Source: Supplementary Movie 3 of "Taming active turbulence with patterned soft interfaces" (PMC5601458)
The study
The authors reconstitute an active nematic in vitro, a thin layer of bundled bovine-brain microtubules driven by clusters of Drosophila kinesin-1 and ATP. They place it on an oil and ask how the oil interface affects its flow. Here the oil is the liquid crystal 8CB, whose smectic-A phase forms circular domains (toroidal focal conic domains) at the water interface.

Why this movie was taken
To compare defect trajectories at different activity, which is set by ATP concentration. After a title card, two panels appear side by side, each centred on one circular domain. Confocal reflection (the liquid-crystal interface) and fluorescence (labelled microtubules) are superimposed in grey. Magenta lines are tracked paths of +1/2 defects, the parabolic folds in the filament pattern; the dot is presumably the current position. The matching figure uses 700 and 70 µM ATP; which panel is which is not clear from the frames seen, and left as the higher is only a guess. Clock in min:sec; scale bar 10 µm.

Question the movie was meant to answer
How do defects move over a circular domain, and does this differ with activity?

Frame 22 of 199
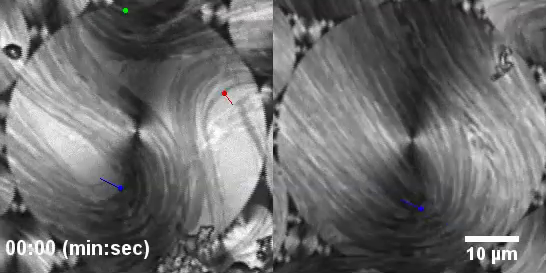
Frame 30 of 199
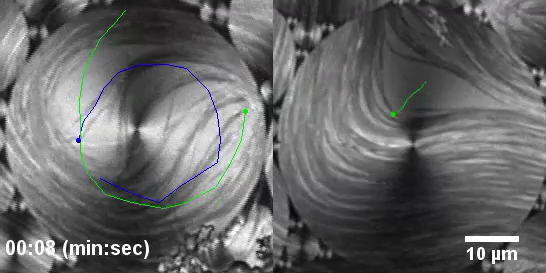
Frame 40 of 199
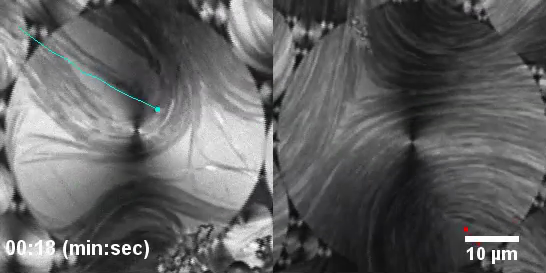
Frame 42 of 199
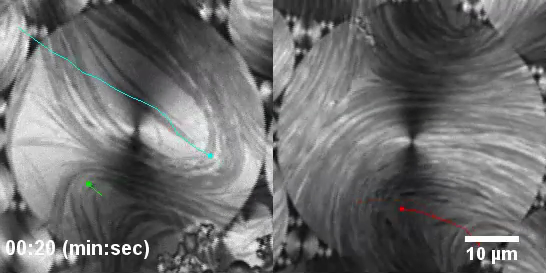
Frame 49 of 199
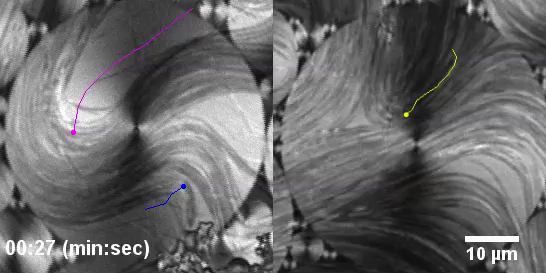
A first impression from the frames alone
A rim aggregate acts as an accidental tracer and suggests slow whole-domain circulation that reverses, although no defect orbits. A dark-outlined aggregate appears at successive positions around the right rim. It moves from upper right (0:00) over the top to upper left (0:12-0:18), then back clockwise over the top to the right side (0:29-0:49). It then goes anticlockwise over the top (0:57-1:09), to upper left (1:15), left (1:26), lower left (1:32), lower right (1:54) and right again (2:07-2:11). After that it drifts clockwise to lower right (2:17-2:34), and a similar object is at lower left by 2:51. The long anticlockwise trip is about one turn in roughly 80 s, or near 2 µm/s at the rim (rough estimate), slower than the folds at 5-7 µm/s. The reversals roughly match the changes in fold sense in the notes (clockwise 0:17-0:57, anticlockwise 1:01-2:09, mostly clockwise after 2:17). Inference: the right domain is not simply failing to rotate. It may have a weak circulation that persists over many fold crossings and then flips. The fold tracks alone would hide this, and the notes did not use it. It could also explain why successive folds share a handedness.

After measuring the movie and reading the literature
Low-fuel swirl keeps changing its spin direction
In one circular domain, inferred to be the low-fuel one, a clump of debris riding the edge reverses direction three times and shows that the filament layer turns as a whole for about 90 seconds in one sense but only for brief spells in the other, unlike five comparison domains that kept their direction all or nearly all of the time.

In the paper's swirls, filament folds circle a round liquid-crystal domain and the sense of rotation is said to be kept. The right-hand domain of Movie 3 carries a clump of debris near its rim. It is probably the 70 µM ATP case, because the left panel shows the same lower-right debris as the 700 µM Fig. 3a. I asked whether the clump is one object, what moves it, and whether it reveals a hidden rotation.

What counts against the strong version comes first. There is one aggregate in one domain. On neither clockwise leg does the rest of the domain turn with it throughout; the far rim has the right sign in only 52-53% of frames. Fold senses are not clustered beyond chance (p=0.43). Sign changes of the domain flow are no rarer than in free turbulence.

The observation itself holds. After registration, the rim kymograph shows a single track, followed by eye through most of the dark bottom passes and hidden only at about 102-109 s. It goes anticlockwise by 77°, back by 114°, anticlockwise by 355°, then back by 142°, reversing near 18, 48 and 131 s at a mean speed of 1.5 µm/s.

The layer carries it. Flow 25-60° away follows it closely (r=0.91), falling to 0.43 on the far side. On both anticlockwise legs the whole rim turns with it in at least 98% of frames. With the aggregate's own sector excluded, net circulation still keeps one sign for 91 s. Domain-wide clockwise turning lasts only about 15 s at a time. The first reader's reversing circulation is therefore partly right.

Comparison sharpens this. Four of four domains of 51-65 µm in Movie 2 hold one sense throughout, two each way, and the left panel does so in 93% of frames. In Movie 1, none of 30 same-sized discs reaches a 91 s run and one reaches the 20 s autocorrelation of 0.44; with heavier smoothing two discs exceed the run. The right domain seems to lie between turbulence and a locked swirl, by a modest margin.

Flow agrees with fold sense during 15 of 17 passages but beforehand in only 11 of 16. Folds making the flow is the simpler reading; circulation steering later folds is unsupported. Why handedness is not held, and whether ATP is the cause, is untested.

The nearest paper is the source, which already uses an adsorbed particle as tracer and plots unsigned winding at low ATP. A hard-wall disk study has wall defects drifting either way. What remains is one reversing domain: a new case of a known kind. Signed winding in more 70 µM domains would decide its worth.

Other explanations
1) Several unrelated aggregates (about 3%): against, one continuous track of matching form; for, hidden stretch at about 102-109 s. 2) Drift or splicing (under 2%): against, shifts of a few px, static rim features do not follow it. 3) Tracer samples only passing streams, no domain circulation (about 15% as full account): for, near-zero domain mean on 2 of 2 clockwise legs and m=1 amplitude (1.48 µm/s) equal to the m=0 rms (1.46); against, the 91 s run with the aggregate sector removed. 4) Ordinary turbulence, domain adds nothing (about 25%): for, sign changes are no rarer than in Movie 1 (17 of 30 discs have as many or more, so the right domain is at the median, 6), 2 of 30 discs have longer runs with heavier smoothing, and 3-4 of 30 equal or exceed it in autocorrelation at 30 and 12 s. Against, with a matched mean-over-disc estimator and lighter smoothing 0 of 30 discs reach its 91 s run (30-87 s), and 1 of 30 reach its relative flow strength (0.41 against median 0.28), 20 s autocorrelation (0.44 against 0.01) or speed-scaled run length. The discs come from one movie at another ATP level and are not fully independent. 5) Circulation as a memory that sets later fold sense (about 15%): against, 9 of 16 neighbouring pairs alike, p=0.43; longest run 7, p=0.12.

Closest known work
Nearest: PMC5601458 (opened), same system, adsorbed particle as flow tracer, low winding at low ATP; it reports preserved handedness and oscillating speed, not reversal. PMC9637202 (opened, passages only): microtubule active nematic in hard-walled disks; a single wall defect stays put or drifts clockwise or anticlockwise with similar likelihood; the passages read describe no sign flips of net circulation. PMC8452819 (abstract only): simulated circulation of trapped microtubules. PMC13044720 (abstract only): rods advected by an active nematic film. Left as new: in one domain, inferred low-ATP, net circulation changes sign while domains in the paper's other measured panels hold theirs. The circular-confinement study by Opathalage 2019 was seen only as cited in PMC9637202, so prior reports of reversal there are not excluded.

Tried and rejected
First Movie 2 measurement used misplaced circles and was discarded; corrected in a check. Automatic tracking through three gaps was replaced by hand-read points. Fold-memory test: not significant. Lag test: far-rim correlation peaks at +2 s (0.77 against 0.75), no meaningful delay. PIV quality thresholds of 0.3-0.6 barely change leg means. Matched comparison with Movie 1 run after the first report: excess persistence holds on most but not all measures. Sign agreement between single folds and aggregate is 15 of 19 on the right; on the left panel, an unrelated domain, it is 16 of 26, so this kind of agreement alone is weak. Automatic fold extraction truncates tracks; my mean |Q| of 0.31 should not replace the paper's. Left-panel PIV is poor (41% valid vectors); only its sign is used. Not run, for lack of data: second low-ATP domain, beads in oil or water.

